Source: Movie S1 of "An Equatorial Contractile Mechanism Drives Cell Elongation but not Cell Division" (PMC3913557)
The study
The authors examine the actin and myosin network in notochord cells of embryos of the sea squirt Ciona intestinalis, and ask how these cells change shape during tail development. The notochord is a single file of 40 roughly cylindrical cells. Each has two lateral domains, at its anterior and posterior ends, that touch neighbouring notochord cells, and one circumferential basal domain that faces the surrounding sheath.

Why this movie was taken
It is part of the basic description of the surface of these cells during the elongation phase, with no mutant protein or drug described for it. The embryo is at 17 hours post-fertilization. Notochord cells express lifeact-mEGFP (green), which binds actin filaments; the plasmid is introduced by electroporation, so expression can differ between cells. Single panel. Each frame is a confocal maximum projection of 20 sections, 1 µm per section, about 20 s apart, for about 5 min (16 frames). Clock time and elapsed seconds are printed. Scale bar 10 µm. The orientation of the embryo is not stated for this movie.

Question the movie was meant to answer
Does the outline of the notochord cells change over these minutes, and how is the actin label distributed at the cell surface over time?

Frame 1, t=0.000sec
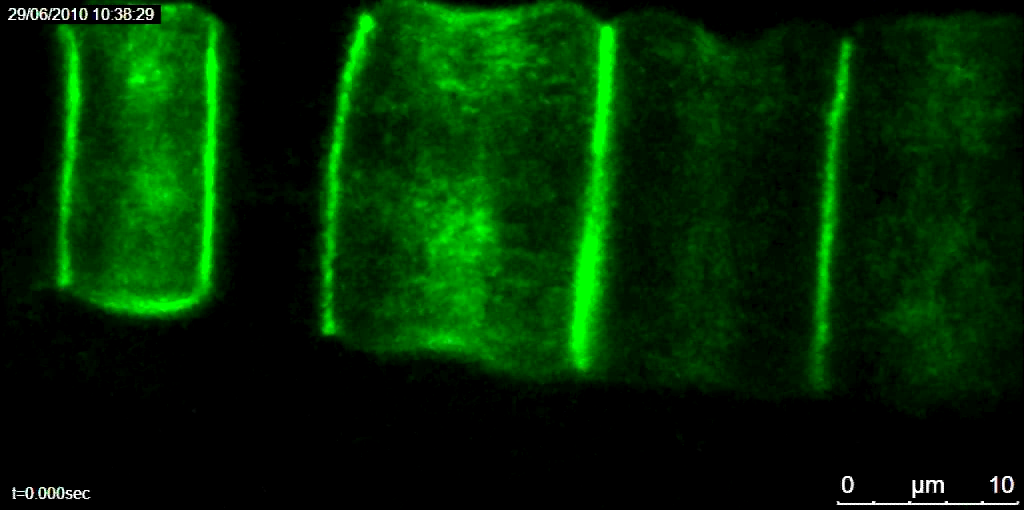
The notochord is a single file of cells within a sheath, and it lengthens as each cell narrows and extends along the tail axis. Beneath the membrane, actin filaments and myosin form a contractile cortex. Tension around the circumference could squeeze a cell of nearly constant volume and push its ends apart, while the sheath and neighbours resist. Lifeact reports where filaments are, not myosin or force, so the movie asks whether the basal cortex reorganises and whether the outline moves with it.

At the start, the cells are still in elongation: the brightest complete cell is about 14 µm long and 18 µm across, and the isolated one is only about 8 µm long. Actin lines the lateral domains strongly, partly because these walls are seen edge-on and a shared wall can hold two labelled cortices. On the basal surface, filaments form a patchy, broad circumferential zone near mid-length, with fainter flanks. Some basal outlines dip near this equator and bulge beside it, as expected if the band were constricting, but the isolated cell bulges outward at one basal edge despite strong actin there. The dark gap is probably a notochord cell without the plasmid, so brightness differences between cells cannot be read as actin differences.

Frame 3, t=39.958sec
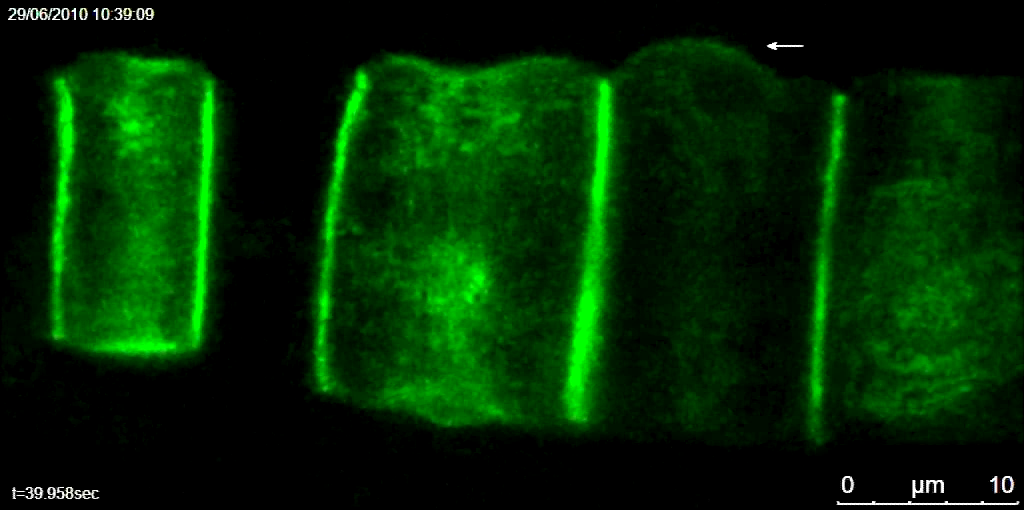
The basal surface of a notochord cell is pushing outward locally. In the weakly labelled third cell, a low swelling beside its lateral wall enlarges mostly between 20 and 40 s into the arrowed dome, roughly 9 µm wide and 2.5 µm high. It now covers the mid-length region where the outline dipped before. Only a thin, faint actin rim lines it, so internal pressure is probably pushing cytoplasm out where the cortex is weak, as in blebs, although low expression also makes this rim dim.

In the last cell, actin surges at the same time across much of the surface facing the viewer: the strongly labelled area roughly triples, to about 100 µm², with curved arcs toward its edge. This may be a bleb seen face-on, already building cortex, but its height is not visible here.

Other basal edges change too: the brightest cell keeps its equatorial dip on one side, but on the other its actin-rich mid-length edge turns from indented to bulging, while the isolated cell's bulge flattens. The row shifted about 3 µm around 20 s, smearing that time point, so a slight roll could account for some of these edge and patch changes. Cell lengths barely change, so this is local remodelling, not measurable elongation.

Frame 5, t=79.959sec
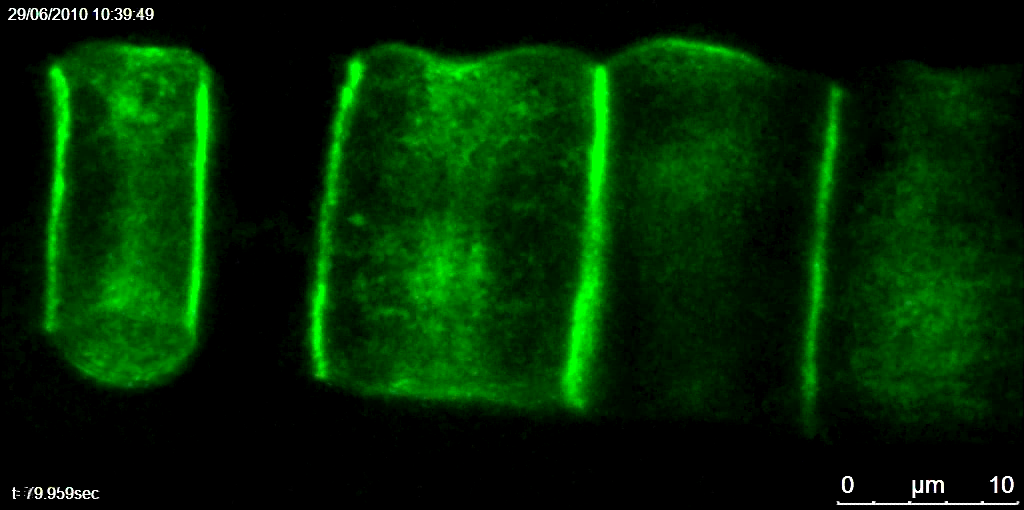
Blebbing now recurs in a second cell, while the first bleb builds a cortex. In the third cell, the arrowed dome's rim actin roughly doubles by 60 s and rises further by 80 s, and the dome sinks slightly relative to its lateral walls, from about 2.6 to 2.1 µm. Its early dim rim was therefore not just low expression. In blebs of other cells, a cortex re-forms inside after about 10–30 s of expansion and myosin is thought to help pull it back (PMC4632591), probably the phase starting here.

The isolated cell's basal edge, flat and actin-rich through 60 s, balloons by 80 s into a dome about 3 µm high spanning the cell's length. The bright edge gives way to a thin rim. A faint line at the dome's base may be old cortex left behind, unblebbed surface at another depth in the same projection, or the edge caught before it moved during the stack. This bleb began where actin was strong, so a sparse cortex is not required; tension may have torn or detached it. The brightest cell's bulge flattens, while its opposite dip persists. The last cell's actin patch shrinks and draws in, as if the surge there were already being compacted or disassembled.

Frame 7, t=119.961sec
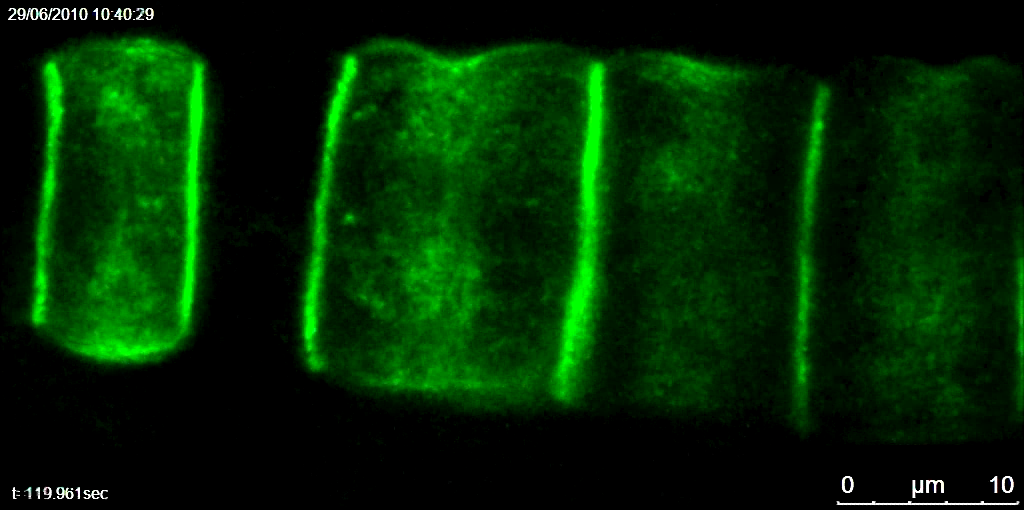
Both blebs are now retracting as their cortex rebuilds. In the isolated cell, the dome that ballooned within one interval sinks from about 3 to 2 µm over 40 s. By 100 s actin arcs line its thin rim, and by 120 s they have condensed into a dense band, strongest at mid-length; some layering could be the rims of successive optical sections. The faint line at the dome's base is already gone by 100 s, so any old cortex there may have disassembled, though motion during the stack remains possible.

The third cell is further along: its dome has slumped to about 1 µm, and thick actin gathers toward mid-length, but the outline has not yet dipped again. Fast swelling followed by slower, actin-rich retraction fits the bleb cycle in other cells, where withdrawal takes 1–2 min (PMC4632591), with myosin, unseen here, probably pulling on the new filaments. Recovery also restores actin near the equator.

The third cell shortens during this retraction, from about 12.8 µm at 40–60 s to 12.2 µm, while the isolated cell barely lengthens. Returning a bleb therefore does not simply push apart the ends of the cell that made it, although tilting of a lateral wall in depth could contribute. The brightest cell keeps its dip and length.

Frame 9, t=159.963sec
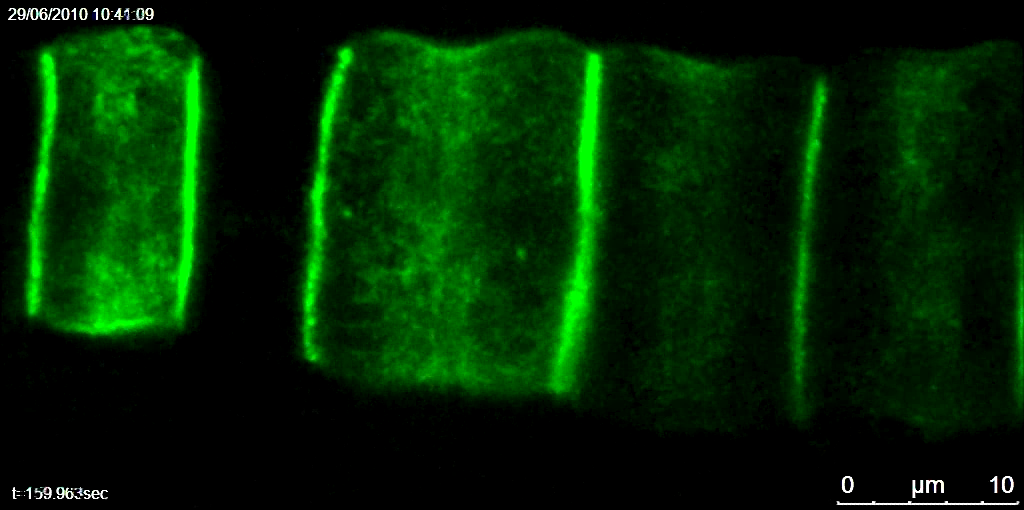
The isolated cell is completing its bleb retraction under a compact actin cortex. Its dome sinks from about 2 µm to 1.5 µm by 140 s and to under 1 µm by 160 s, while the broad actin band sharpens into a bright line across mid-length. The cycle, swelling within 20 s and then withdrawing over about 80 s, resembles that of the third cell. Myosin is probably compacting the rebuilt network, though neither it nor force is labelled. The same cell's opposite basal edge stays bulged, so the two sides are controlled locally rather than by cell-wide pressure alone.

The third cell's bleb is nearly gone, about 100 s after it peaked, and a shallow mid-length dip is returning. The thick actin at its edge thins to about two thirds of its 120 s level, suggesting that cortex added for retraction is then disassembled. In the brightest cell, patchy equatorial actin becomes a more continuous circumferential band beside a steady dip.

As its dome returns, the isolated cell lengthens by about 0.2 µm, to 8.2 µm. That is what displaced cytoplasm pressing on the lateral walls would do, but the third cell stays near its shortest, 12.2–12.3 µm, so retraction and lengthening are not consistently paired.

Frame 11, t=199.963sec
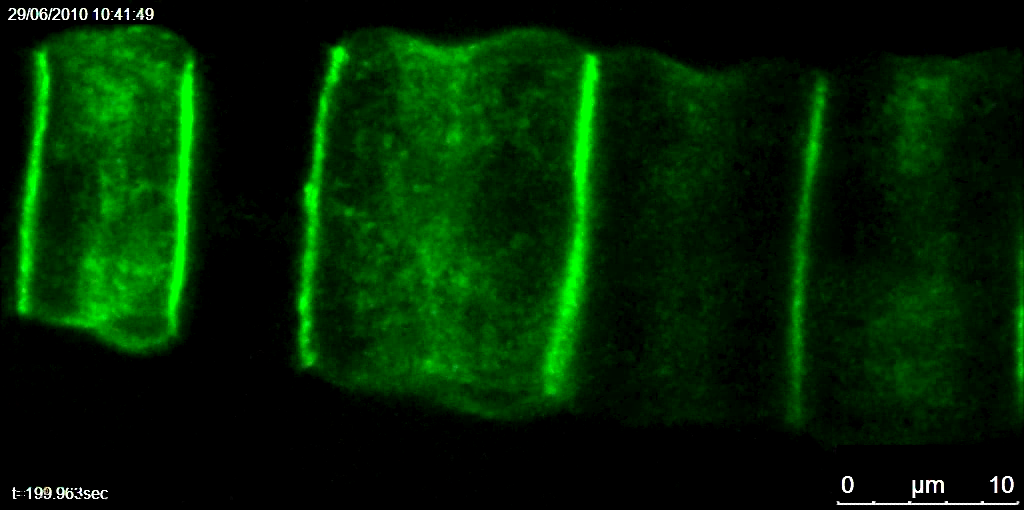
The isolated cell blebs again before fully settling, and the brightest cell joins in. By 180 s, the isolated cell's just-compacted basal edge gives rise to a smaller dome, about 4 µm wide and 1.5 µm high, between mid-length and one lateral wall. The bright actin line stays at its base while a thin, dim rim forms outside it. Membrane may have detached from an intact cortex; alternatively, the line is unblebbed surface just above or below the bleb, overlaid in the projection. By 200 s, the rim has gained actin and the base line has faded beneath the dome, probably as new cortex assembles and any old cortex disassembles.

The brightest cell's basal edge on that same side swells faintly by 180 s, then forms a broad dome bounded by layered actin arcs near its lateral wall. Its opposite equatorial dip persists, and the third cell's dip is now fully restored. Both new blebs lie off the equator, perhaps because tension there drives cytoplasm into the weaker flanks.

The isolated cell reaches its greatest length so far, about 8.35 µm against 7.8 µm at the start, and the third cell begins to recover length. These are small shifts of the shared walls, not elongation of every cell.

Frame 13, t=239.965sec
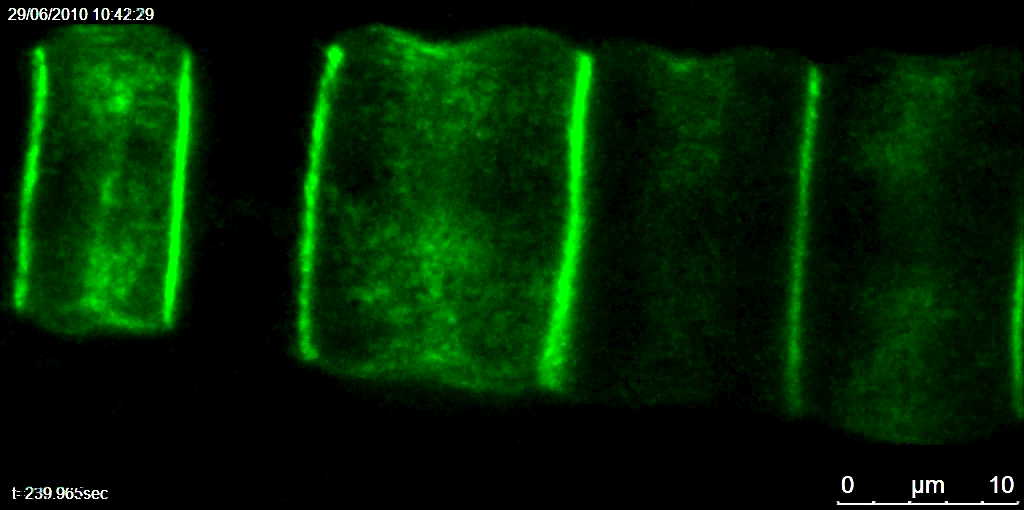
The isolated cell's blebbing switches flanks: one bleb retracts as another forms across mid-length on the same basal side. The bleb near its gap-facing lateral wall shrinks by 220 s as rim and base draw together into an actin-rich edge, nearly flat by 240 s. This smaller bleb lasted only about 40–60 s. Meanwhile the opposite flank swells faintly by 220 s, then into a dome about 1 µm high with a thin, dim rim. Cytoplasm displaced by retraction may push out the neighbouring flank, while equatorial actin probably restrains the membrane between them, though local cortex weakening could also explain the switch.

The brightest cell's dome also flattens as its actin arcs merge toward the edge, while its opposite equatorial dip persists; a very dim zone outside the actin-rich edge by 240 s hints at another swelling. The third cell keeps its dip without a clear gain of actin there. The last cell's basal edge becomes more actin-rich, but the recorded signal is cut off straight there, so whether it bulges cannot be judged.

The isolated cell is now slightly shorter, about 8.2 µm, and the third slightly longer, about 12.65 µm, so blebbing accompanies fluctuating cell lengths rather than steady elongation.

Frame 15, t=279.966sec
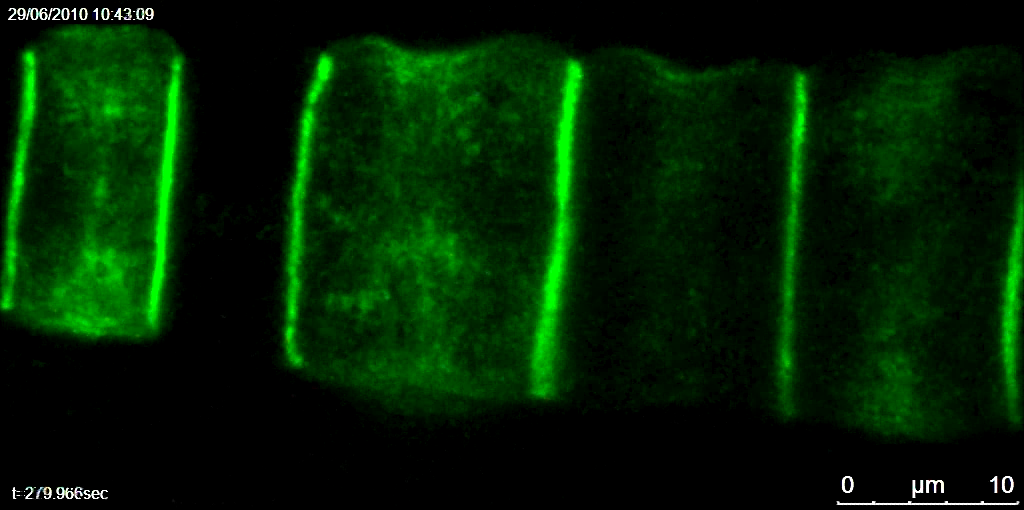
The brightest cell starts another bleb just after its previous one flattened, while the isolated cell finishes its own. By 260 s the brightest cell's basal membrane has pushed out about 2 µm into a broad dome with a very faint rim, and an actin-rich edge remains as a line at its base. Membrane peeling from a largely intact cortex would give this, but so would unblebbed surface at another depth, as in the isolated cell. By 280 s weak actin fills the dome, probably new cortex, but it has not clearly sunk. It is centred near mid-length, which weakens my suggestion that equatorial actin restrains the membrane and directs blebs to the flanks.

In the isolated cell, the flank bleb subsides over about 40 s into a nearly straight edge backed by a broad actin patch. In the last cell, basal actin narrows toward its equator, which could reflect contraction, though force is unmeasured. The brightest and third cells keep their opposite dips. The third cell has regained most of its lost length, to about 12.8 µm, with no bleb on its visible edges, so its length can change without blebbing there.

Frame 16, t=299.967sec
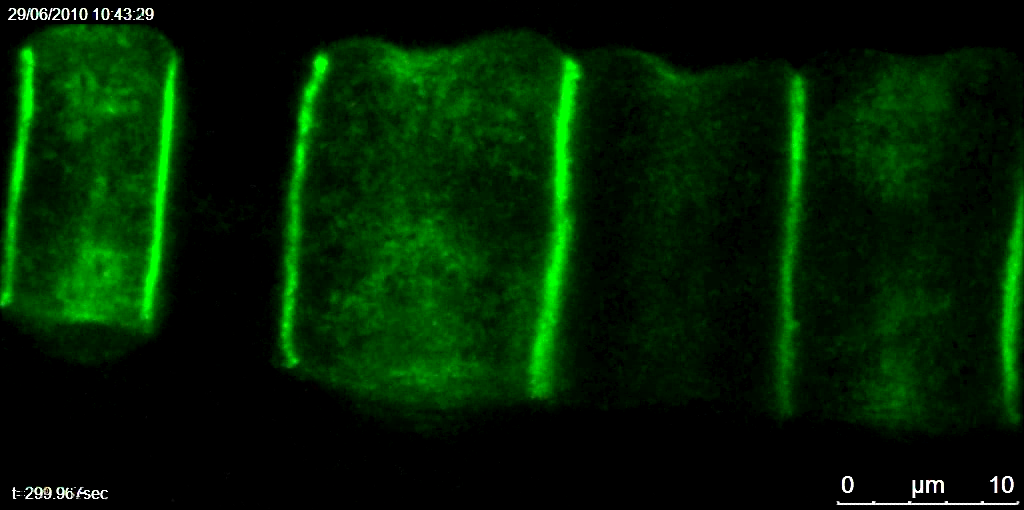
The isolated cell blebs once more on the basal side where its last bleb had just settled. Within one interval, its nearly straight edge gives rise to a dome spanning almost the whole cell length and about 2 µm high, lined by a thin, very faint rim. An actin-rich edge stays behind as a continuous line, bowed slightly inward. Membrane may have peeled off a cortex still under tension, unless the line is unblebbed surface at another depth. Strong actin here evidently did not secure the membrane; weak attachment or high tension could explain the repeats, but neither is labelled.

In the brightest cell, the dome stays out with faint layered actin inside, neither clearly stronger nor lower than at 280 s, so its retraction has not visibly begun. Its opposite equatorial dip and the third cell's dip persist.

Over five minutes, basal outlines repeatedly swell and recover as actin rearranges, while lateral walls stay strongly actin-lined. The isolated and third cells lengthen or shorten by roughly 0.5–0.8 µm but end near their starting lengths. The unlabelled gap widens from about 7.1 to 7.6 µm, and the row from the isolated to the third cell gains only about 2%, too little to separate from tail bending or roll. How blebbing relates to elongation remains unresolved here.

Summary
Notochord cells at this stage carry strong actin along their lateral domains and a patchy actin zone around the equator of the basal domain. In Ciona notochord cells, a basal actomyosin ring constricts the circumference and helps drive elongation (PMC4612727); myosin is unlabelled here. Over 300 s the basal surface repeatedly blebs and recovers. The third cell swells at 20–40 s to about 2.5 µm, gains rim actin by 60–80 s, slumps to about 1 µm by 120 s and dips again at mid-length by 160–180 s. In the last cell, surface actin surges at 40–60 s and disperses by 140 s, perhaps a bleb seen face-on. The isolated cell balloons about 3 µm by 80 s and retracts by 160 s as actin condenses along its edge. It blebs again at 180 s, 220–240 s and 300 s. The brightest cell forms domes around 200 s and 260 s, and the second still stands at the end. Swelling usually takes about one 20 s interval, whereas recovery takes 40–100 s and accompanies actin build-up. Equatorial dips persist on the other side of the brightest cell. Cell lengths fluctuate: the isolated cell goes from 7.8 to 8.3 to 8.0 µm, and the third from 12.9 to 12.2 and back. The measured row gains about 2%, mostly in the unlabelled gap, so steady elongation by these cycles is not shown.

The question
Yes, basal outlines change within minutes, and the movie shows this clearly. The isolated cell's edge is domed at 80 s, nearly flat at 160 s and domed again at 300 s, and the third cell's dome at 80 s has become a dip by 180 s. Actin stays strong at lateral domains, while basal actin is patchy, concentrated near mid-length and rearranging. New domes have thin, faint rims, several of which later gain actin (third cell 40–80 s, isolated cell 200 s), and retracted edges are often actin-rich (160 s). The movie only partly explains causes: it shows four cells, unevenly expressing lifeact, in projections every 20 s, without myosin, force or membrane labels, and the row moved during the stack at 20 s.

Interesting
1. Membrane may peel from intact cortex. An actin line stays at the dome's base at 180, 260 and 300 s, suggesting weak membrane attachment rather than cortical rupture. Low to moderate confidence, because unblebbed surface at another depth, or motion during a stack, would look the same in a projection. Test with a membrane marker, faster single-plane imaging, and altered ERM linkers.

2. One basal side blebs repeatedly. The isolated cell's four episodes all arise on the same side, and the brightest cell's domes share it, whereas the third cell's bleb is opposite. Local sheath or neighbouring tissue may be softer there. The pattern is clear, but the cause is a guess from few cells. Test by orienting embryos, labelling laminin and softening the sheath locally.

3. Blebbing and length are not simply coupled. The isolated cell lengthens about 0.5 µm between 100 and 200 s, spanning the retraction of its large bleb and the start of the next, but the third cell shortens about 0.6 µm as its own bleb returns. Actin-rich equators often coincide with dips, yet blebs also form there. Neighbours may trade length through shared walls while the equatorial ring sets the slow trend. Low confidence, because wall tilt in depth could contribute. Test by imaging myosin with actin in full volumes, cutting the equator by laser, and measuring cell volume, blebbing and length over hours.

